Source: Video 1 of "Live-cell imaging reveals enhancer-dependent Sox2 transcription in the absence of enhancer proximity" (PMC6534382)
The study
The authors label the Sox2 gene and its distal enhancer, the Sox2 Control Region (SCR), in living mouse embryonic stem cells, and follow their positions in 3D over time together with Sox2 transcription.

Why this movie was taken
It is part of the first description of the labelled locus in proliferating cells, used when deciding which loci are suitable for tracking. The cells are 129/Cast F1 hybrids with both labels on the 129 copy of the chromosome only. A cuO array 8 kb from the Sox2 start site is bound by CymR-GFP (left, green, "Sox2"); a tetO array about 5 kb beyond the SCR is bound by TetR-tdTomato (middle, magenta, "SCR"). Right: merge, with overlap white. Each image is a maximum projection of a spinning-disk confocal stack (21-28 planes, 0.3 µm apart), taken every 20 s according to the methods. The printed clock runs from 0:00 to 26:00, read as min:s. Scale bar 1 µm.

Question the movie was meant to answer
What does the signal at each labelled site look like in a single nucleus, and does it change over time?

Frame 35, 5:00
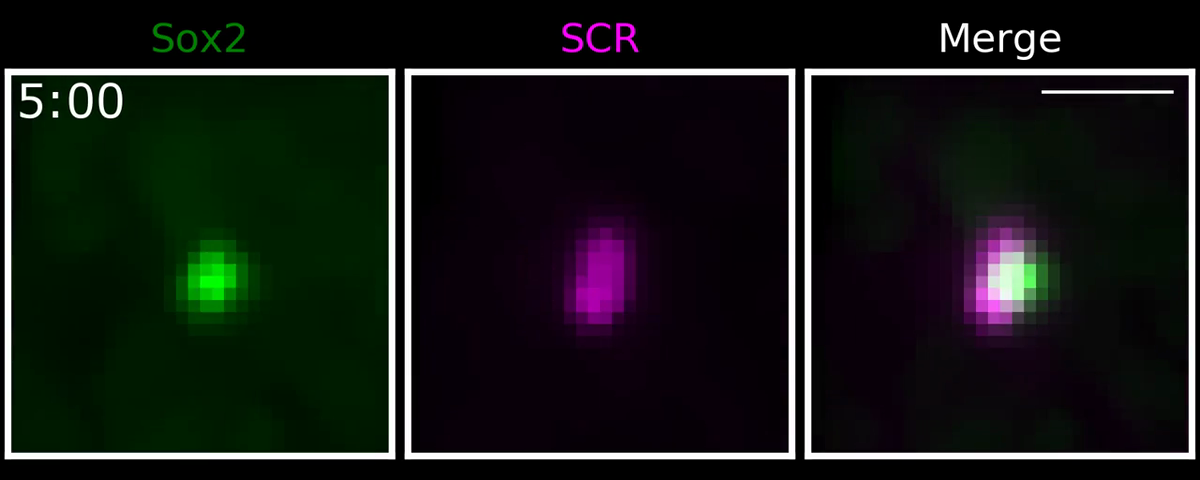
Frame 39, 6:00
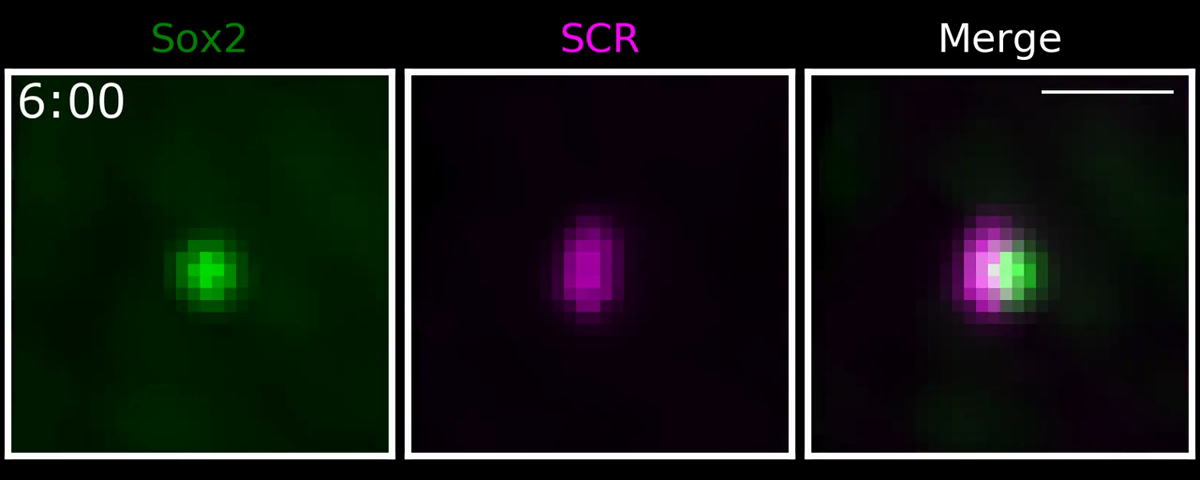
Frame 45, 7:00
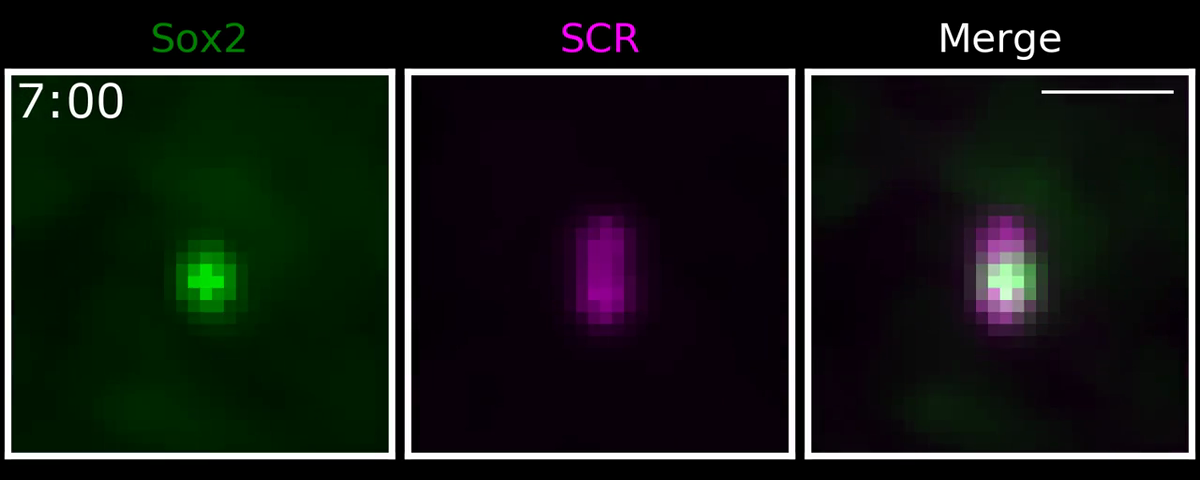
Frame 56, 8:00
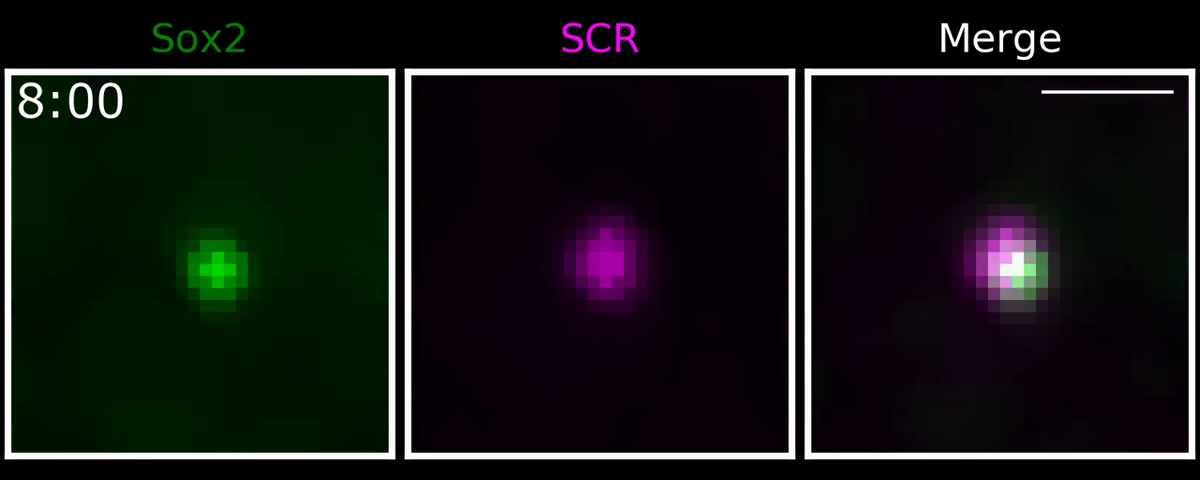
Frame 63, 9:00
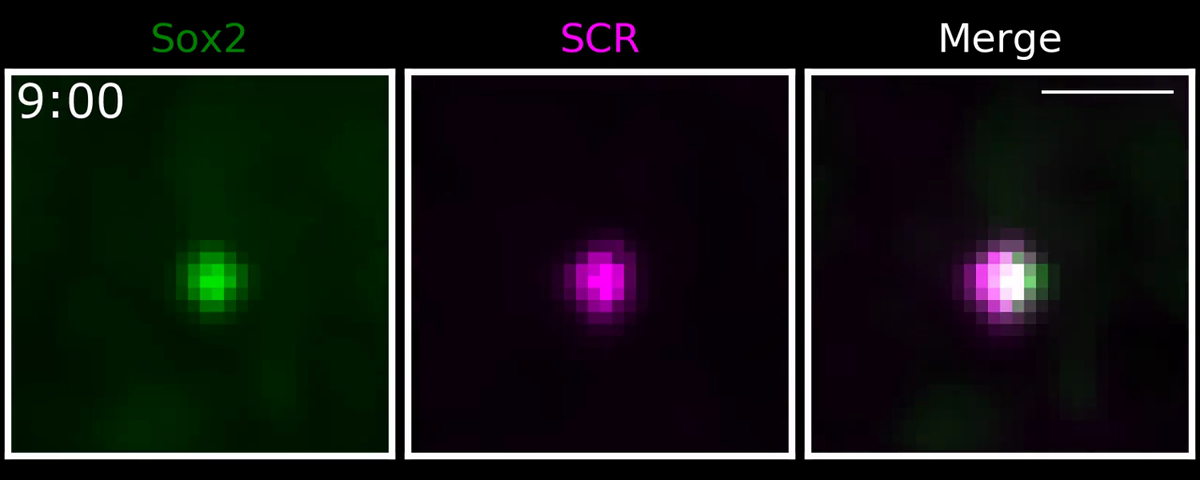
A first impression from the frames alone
Two ends of one roughly 100 kb region differ: SCR stretches repeatedly, Sox2 stays round. Frames: TetR-tdTomato becomes a rod in at least three episodes (about 3:00–7:00, 11:00–13:00, 23:00–25:00) while CymR-GFP stays one compact focus. Blur of the whole locus would affect both labels if they were imaged together. Inference, with three rivals: sister cohesion is looser at the SCR than at Sox2; a fork has passed the SCR but not Sox2, leaving two enhancers and one gene; or the tetO array is longer or more easily unfolded than the cuO array. The second would briefly change enhancer dosage relative to the gene. The background does not explain the asymmetry.

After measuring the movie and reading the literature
Copied enhancer label splits; gene label stays single
In one mouse stem cell nucleus the label beside the Sox2 enhancer repeatedly splits into two near-equal spots and closes again within minutes while the label beside the gene stays one spot, most likely because the DNA there has been copied; why the gene end stays single was not tested.

This rests on one locus in one nucleus. What would decide its cause, label intensity against G1 or a cell-cycle marker, is missing from the movies.

Over 80 distinct time points the label beside the SCR is elongated in 33, the label beside Sox2 in none. The SCR rod keeps a diffraction-limited width, and in 20 time points it is much better described by two balanced spots than by one (R2 0.98 against 0.82). In the first 15 minutes each lobe is about half as bright as the rejoined spot, and the total does not change on splitting. The lobes open to 300-600 nm and close again at about 4, 6, 7-8 and 12-13 min; flickering after 23 min is dimmer and less certain. A Sox2 doublet 200 nm apart would have been seen. Both colours were taken in each plane before moving on, so movement cannot stretch one colour only.

Two equal lobes are what two copies of the array would give, and the authors say so: the movie is titled as sister chromatids, its caption notes two spots for the SCR label, and such cells were excluded as S/G2. They do not remark that Sox2 stays single. Unfolding of the longer tetO array fits poorly, as singlet cells with this array hardly ever show rods (1 of 228 fits), although those cells were selected.

Why Sox2 stays single is untested. It may be replicated with sisters held closer. The nearest study found this pattern at another locus: one of two arrays splits and closes over minutes in late G2 while its neighbour, within 5 kb of a cohesin-rich site, mostly stays single, with controls clearing the arrays. CTCF and cohesin peaks lie near the cuO array here, but the SCR has peaks too. During SCR splits Sox2 elongates very slightly along the same axis, a weak hint of two copies that shared motion could also give. Or a fork has passed the SCR but not Sox2: brightness does not double, but a fork might need longer than 26 min.

Other movies do not help: none of four other cells shows the pattern, three because doublets were removed, and in Video 5 the Sox2 end is no rounder than the SCR end.

I put two SCR sisters at about 93%, a replicated but cohered Sox2 end at about 60%, and a fork between the ends at 20-25%. The asymmetry is real in this cell, but the doublet is in the caption and the pattern is published elsewhere. Counting one-sided doublets at each end in the deposited raw stacks would be the next step.

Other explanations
1. Fork between the ends (two enhancer copies, one gene copy): about 25%. For: fits all the images equally well. At usual fork speeds of 1-2 kb/min (established knowledge) crossing about 125 kb can outlast 26 min, so no Sox2 intensity rise (4.97 to 4.46) does not exclude it. Against: a narrow window; in the closest study one-sided splitting was infrequent in late S and early G2, commoner in late G2; slight co-aligned Sox2 elongation (weak). Not decided.
2. Stretching of one longer tetO array (224 against 144 repeats): about 5%. For: the lengths differ, and the authors allow non-diffraction-limited arrays. Against: two balanced lobes with constant sum; selected singlet cells with this array do not show it (1/228). No swap was available.
3. Motion, drift or focus: under 2%. Interleaved colours, constant minor width and a round Sox2 spot argue against it.
4. Sox2 sisters separated along Z only: about 3% throughout, possible in single time points; raw stacks would test it.

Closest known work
PMC6504890 (Eykelenboom et al., J Cell Biol 2019; opened), the nearest. Same: two operator arrays in cis (250 kb in human, 100 kb in chicken cells), live; one label splits while the other stays single; split and closed states exchange within minutes; strong asymmetry between ends, shown not to be an array artefact by lacO at another site and by FISH without arrays; attributed to local CTCF/cohesin. Differs: other cells and loci, staged cell cycle, one-minute sampling. Left as new: the same pattern at the Sox2/SCR pair in one mouse stem cell, at 20 s sampling. It cites Stanyte et al. 2018 for cycling at about 30 min; that paper could not be opened.
PMC13631365 (EMBO J 2026; passages): cohesive cohesin concentrates at high-level TAD boundaries in HeLa G2; not live imaging of this locus. As the SCR end is itself a possible boundary, this does not clearly favour tighter cohesion at Sox2.
PMC10425840 (EMBO J 2023; abstract only): loop extrusion resolves sisters in interphase.
PMC13224857 (Genes Dev 2026; passages): convergent CTCF sites upstream of Sox2 and in the SCR; no sister passage returned.

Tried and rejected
Two-spot fit to Sox2: only faint second components (ratio about 0.1), mostly on distant background; not a doublet. Bleed-through as cause of slight Sox2 elongation: coefficient zero. Absolute intensity against G1 cells: not possible, movies are contrast-scaled and partly saturated. Video 5 as a fluorophore swap: too noisy, no clear doublet. Sister literature at Sox2/SCR: none found.

